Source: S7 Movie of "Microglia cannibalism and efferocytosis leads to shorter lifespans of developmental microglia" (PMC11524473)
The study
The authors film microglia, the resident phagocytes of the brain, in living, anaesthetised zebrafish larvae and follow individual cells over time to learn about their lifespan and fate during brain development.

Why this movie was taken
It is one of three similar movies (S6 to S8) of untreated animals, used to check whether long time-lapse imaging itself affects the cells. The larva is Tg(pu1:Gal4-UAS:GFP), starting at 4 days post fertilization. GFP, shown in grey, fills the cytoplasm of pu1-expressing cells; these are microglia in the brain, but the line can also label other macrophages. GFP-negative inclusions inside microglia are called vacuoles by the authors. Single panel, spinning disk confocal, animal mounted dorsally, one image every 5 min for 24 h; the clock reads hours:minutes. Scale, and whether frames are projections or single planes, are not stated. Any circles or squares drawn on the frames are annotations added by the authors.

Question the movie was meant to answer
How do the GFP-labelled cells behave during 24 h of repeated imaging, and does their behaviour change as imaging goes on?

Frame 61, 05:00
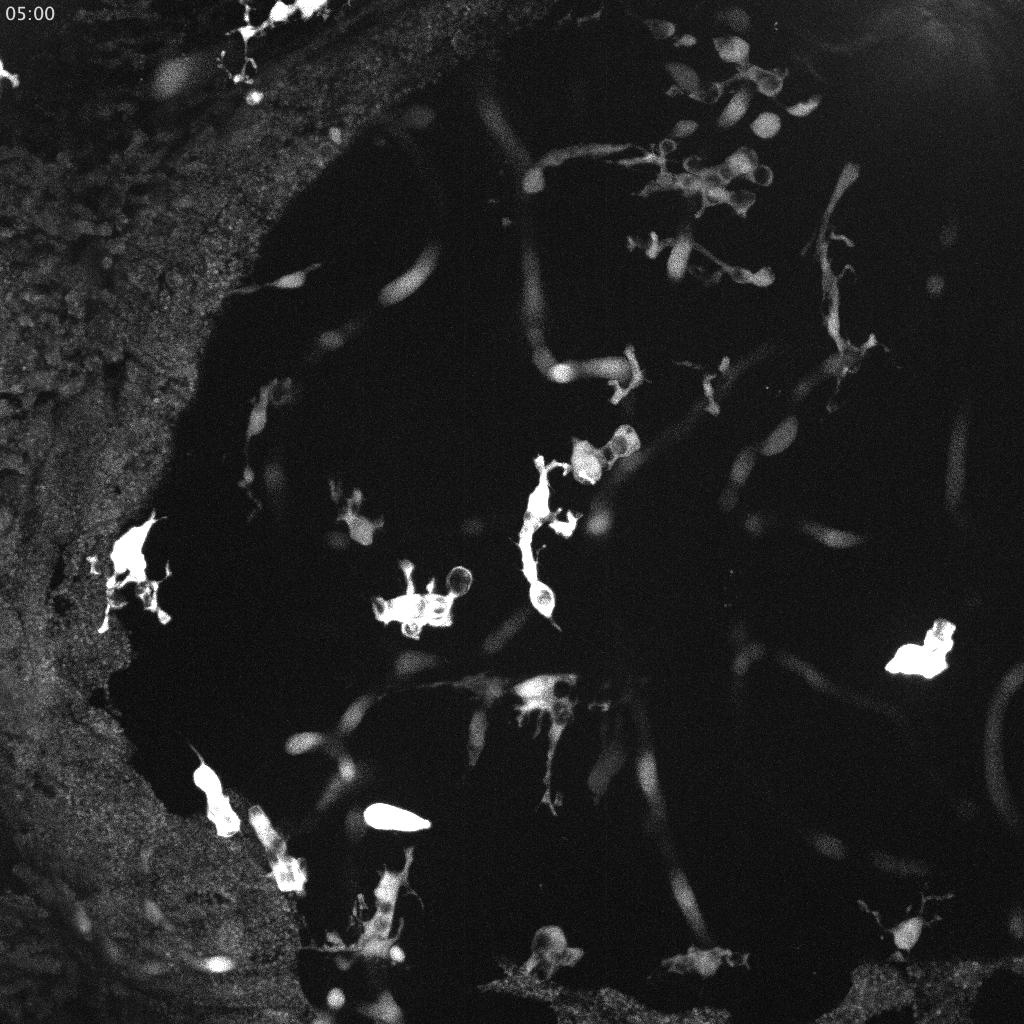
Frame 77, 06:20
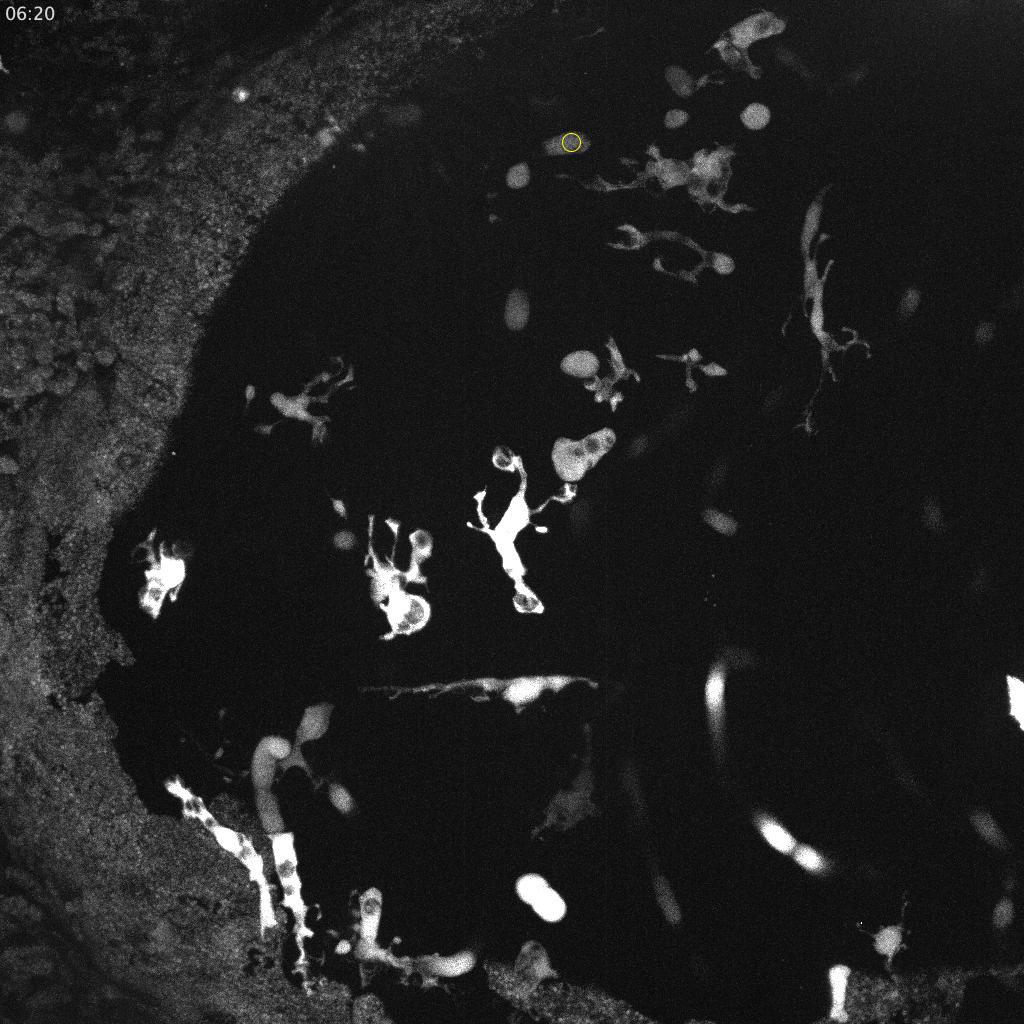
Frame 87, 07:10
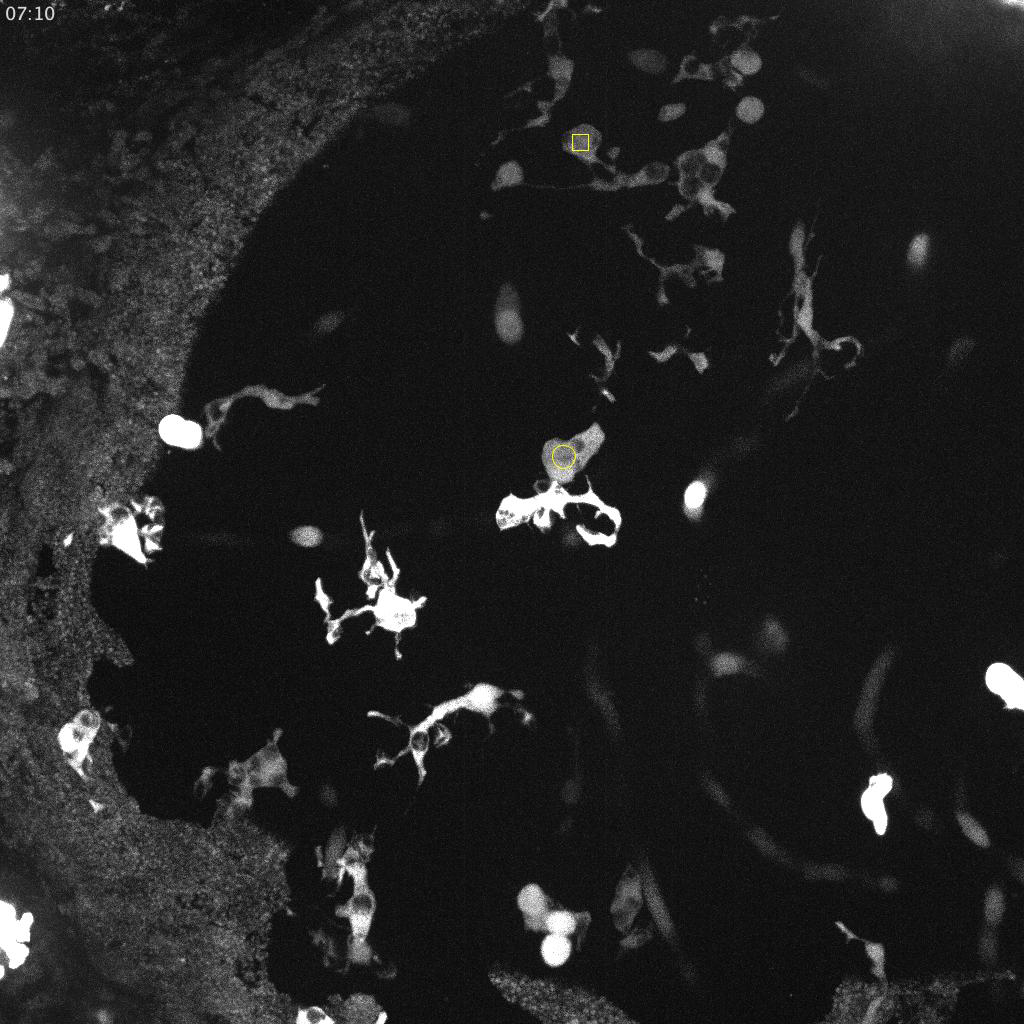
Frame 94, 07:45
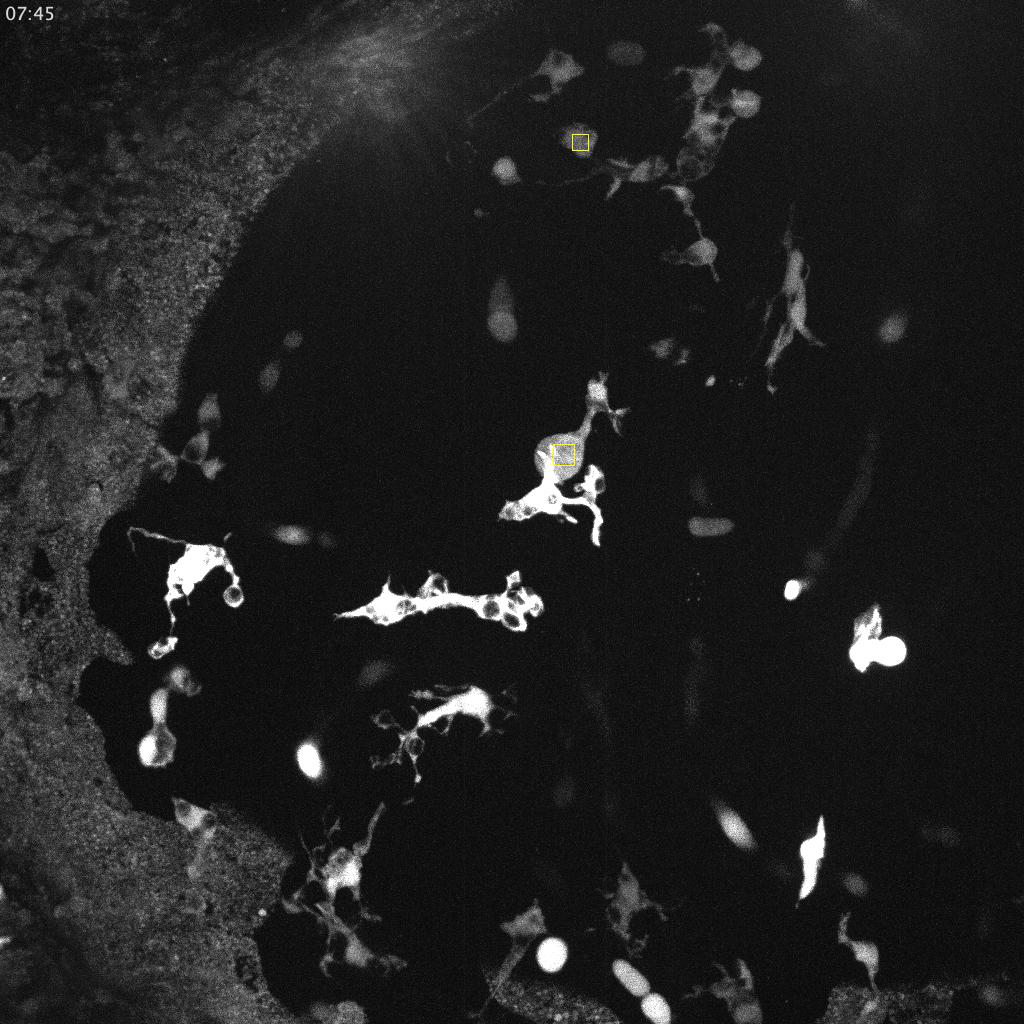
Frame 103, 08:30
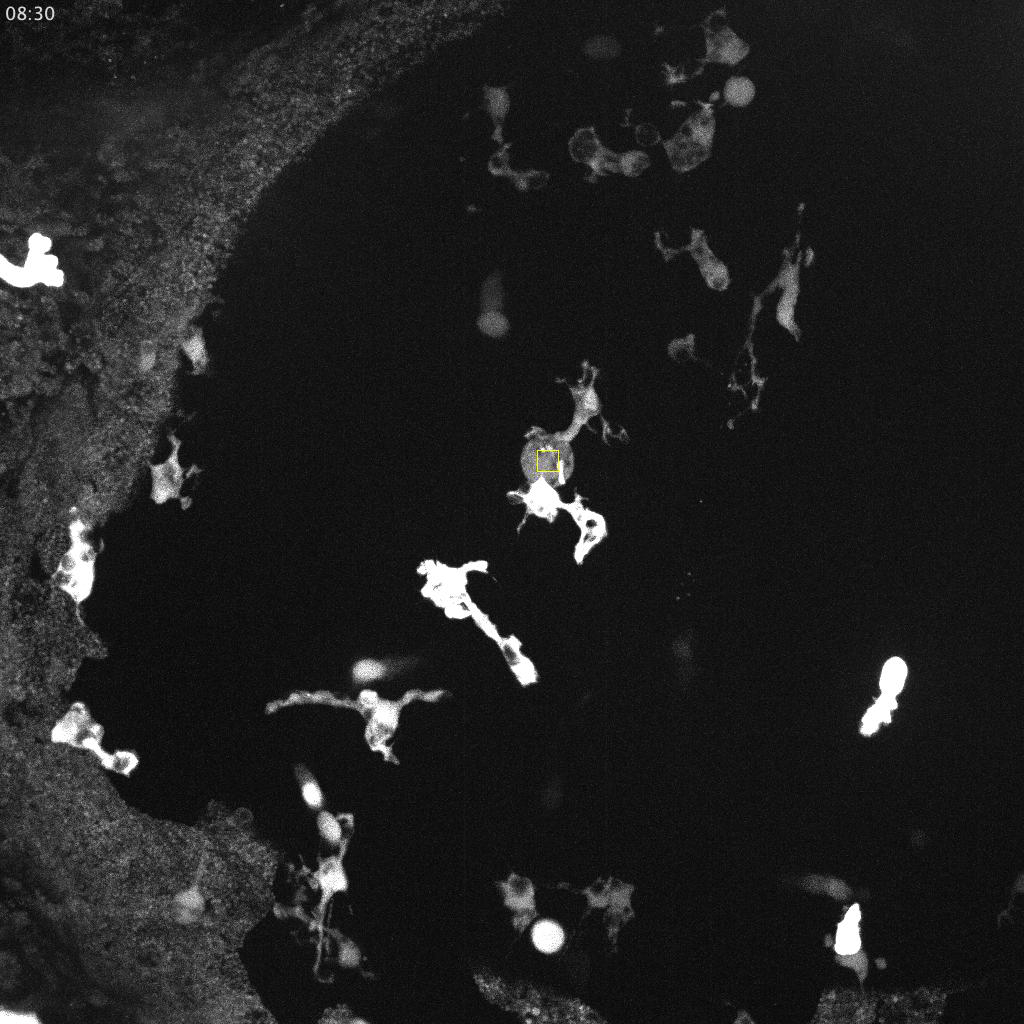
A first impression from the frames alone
Smooth round bodies appear where a vessel-like tube loses its continuous signal; one is scored as a death. Seen: the U-shaped tube is still partly continuous at 05:00. By 05:25-06:10 isolated oval or round bodies lie along its former course, several of them stationary. One of these is circled from 05:55, squared at 06:45 and taken up by a microglia at about 08:15-08:30. Inference: these may be GFP-carrying blood cells stalled in a vessel that lost flow, rather than microglia. If so, the scored death is not clearly microglial, and microglia may be clearing cells from a stalled or regressing vessel. Background knowledge: larval zebrafish brain vessels can be pruned as flow changes.

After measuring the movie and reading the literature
Brain blood flow stops during imaging control movie
In a control film of one fish larva's brain, blood-cell movement stops in a vessel loop at about 5 hours and disappears from 13 of 14 vessel stretches checked by about 10 hours, leaving two blood-cell-like bodies stuck in that loop, but the circled dying cell is a branched cell that rounded up, not one of those bodies.

What cannot be tested comes first. With one colour there is no lumen, no erythrocyte marker and no heartbeat, so the identity of the stranded bodies and the cause of the stop are inferred.

The larva's brain starts with a net of smooth flickering tubes: GFP-carrying cells streaming through vessels. This is expected, because Chen and colleagues found that most circulating cells labelled by this line are erythrocytes.

The first reader was right that a U-shaped loop loses its signal and leaves round bodies. Left limb, right limb and feeder (3 of 3) go dark together between frames 61 and 62. Change between frames falls 16- to 43-fold in the limbs and bottom, with no jump in focus or position. Two ovals remain. One stays; the other travels from the stem, round the bottom, and stops against the first, which is the best evidence that they lie inside the vessel. One of the two later collapses within an interval, leaving a faint bent smear. Its GFP is not conserved in the measured box, so release into the lumen is only a reading.

The main inference fails. Neither of the two scored deaths traces to a stranded oval. The circled one was a spiky, stationary process from the first frame while the limbs flowed (1.0 against 18-46), then smoothed, shortened and became a ball. That fits the paper's dying microglia, though GFP alone does not prove identity. Uptake of ovals by microglia was seen in 0 of 2.

The wider point is that 13 of 14 vessel stretches lose repeated flicker by about frame 120; the last is hidden by crawling cells. Fixed strips mistime some stops because tissue drifts, but direct viewing shows the last moving signal on the right at 09:15. An automatic detector failed its own null test. S8 shows the same by eye; S6 is only suggestive; S1 and S3 cannot test it.

Local pruning explains the U well but not the rest. Impaired circulation under long anaesthesia is my preferred cause, since tricaine lowers blood flow in younger embryos; the staggered timing speaks against a sudden heart stop.

Figures 1-4 and the passages read do not mention it; S1 Fig was unavailable. The claim that imaging is harmless also rests on unimaged fish, which this does not overturn. A test would record heartbeat and erythrocyte flow alongside, with and without tricaine.

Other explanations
1. Circled death is a stranded blood cell (first reader). For: smooth oval near the vessel at f75-80. Against: spiky, branched, stationary from f1 while the limbs flowed; process turns into ball. About 8%.
2. Pruning of a local loop. For: Chen 2012 describes an irreversible flow drop before pruning in this region and line; U and feeder stop first and together; the rest follow at staggered times. Against: 13 of 14 stretches are lost within hours, while pruning as described takes selected segments. About 20% as the only cause.
3. Focus or z-drift. For: tissue drifts, one static oval moves about 44 px in 48 frames, and fixed strips mistime at least one vessel. Against: no jump at f61-62, nearby cells unchanged, ovals left in place. About 5% for the U, about 20% as a contributor later.
4. Fewer labelled blood cells, flow intact. For: only a subset is labelled. Against: one-interval loss in the U while neighbours flicker; fixed ovals would wash away. About 7%.
5. Microglia clear the stranded cells. For: a microglia hugs the upper oval at f139-157. Against: uptake seen in 0 of 2; the lower one collapses with no cell in contact at f162. About 15%.

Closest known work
PMC3419171 (Chen 2012; opened by passages) is nearest: same Gal4-UAS line, circulating GFP+ cells mostly erythrocytes, midbrain loops pruned after an irreversible flow drop, macrophages not required. Same: line, region, loss of flow in a loop. Differs: selected segments, whereas here 13 of 14 stretches go dark within hours.
PMC4526548 (opened by passages): tricaine at 200 ug/ml from 24-72 hpf causes pericardial edema and alters blood flow. Same: long tricaine exposure impairs circulation. Differs: younger embryos, no brain vessels or microglia.
PMC6031709 (abstract only): brain vessel pruning with endothelial apoptosis. PMC12771552 (abstract only): erythrophagocytosis after haemorrhage in adult zebrafish brain.
Left as new: only that this happens inside a published imaging-control movie, with one stranded cell seen to collapse.

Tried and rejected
Circled body as stalled cell: rejected by back-tracing and flicker. Second scored death as an oval: rejected. Focus jump: rejected. Hourly area of flicker: contaminated by microglia and skin noise, and not falling cleanly (S6 shows no clear fall; S7 rises again late); only the maps are used. Fixed-box traces: contaminated by crawling cells. Automatic vessel segments: failed, shifted-null 17-67% in S7, 0 segments in S6, script ended in a plotting error there. Hand-drawn strips: readable in 13 of 14 but biased early by drift, and microglia enter several strips later. GFP mass balance at the collapse: box sum falls from 46275 to 15865, so conservation, which a simple release would predict if all stayed in the box, is not shown. Microglial uptake of ovals: 0 of 2 seen.

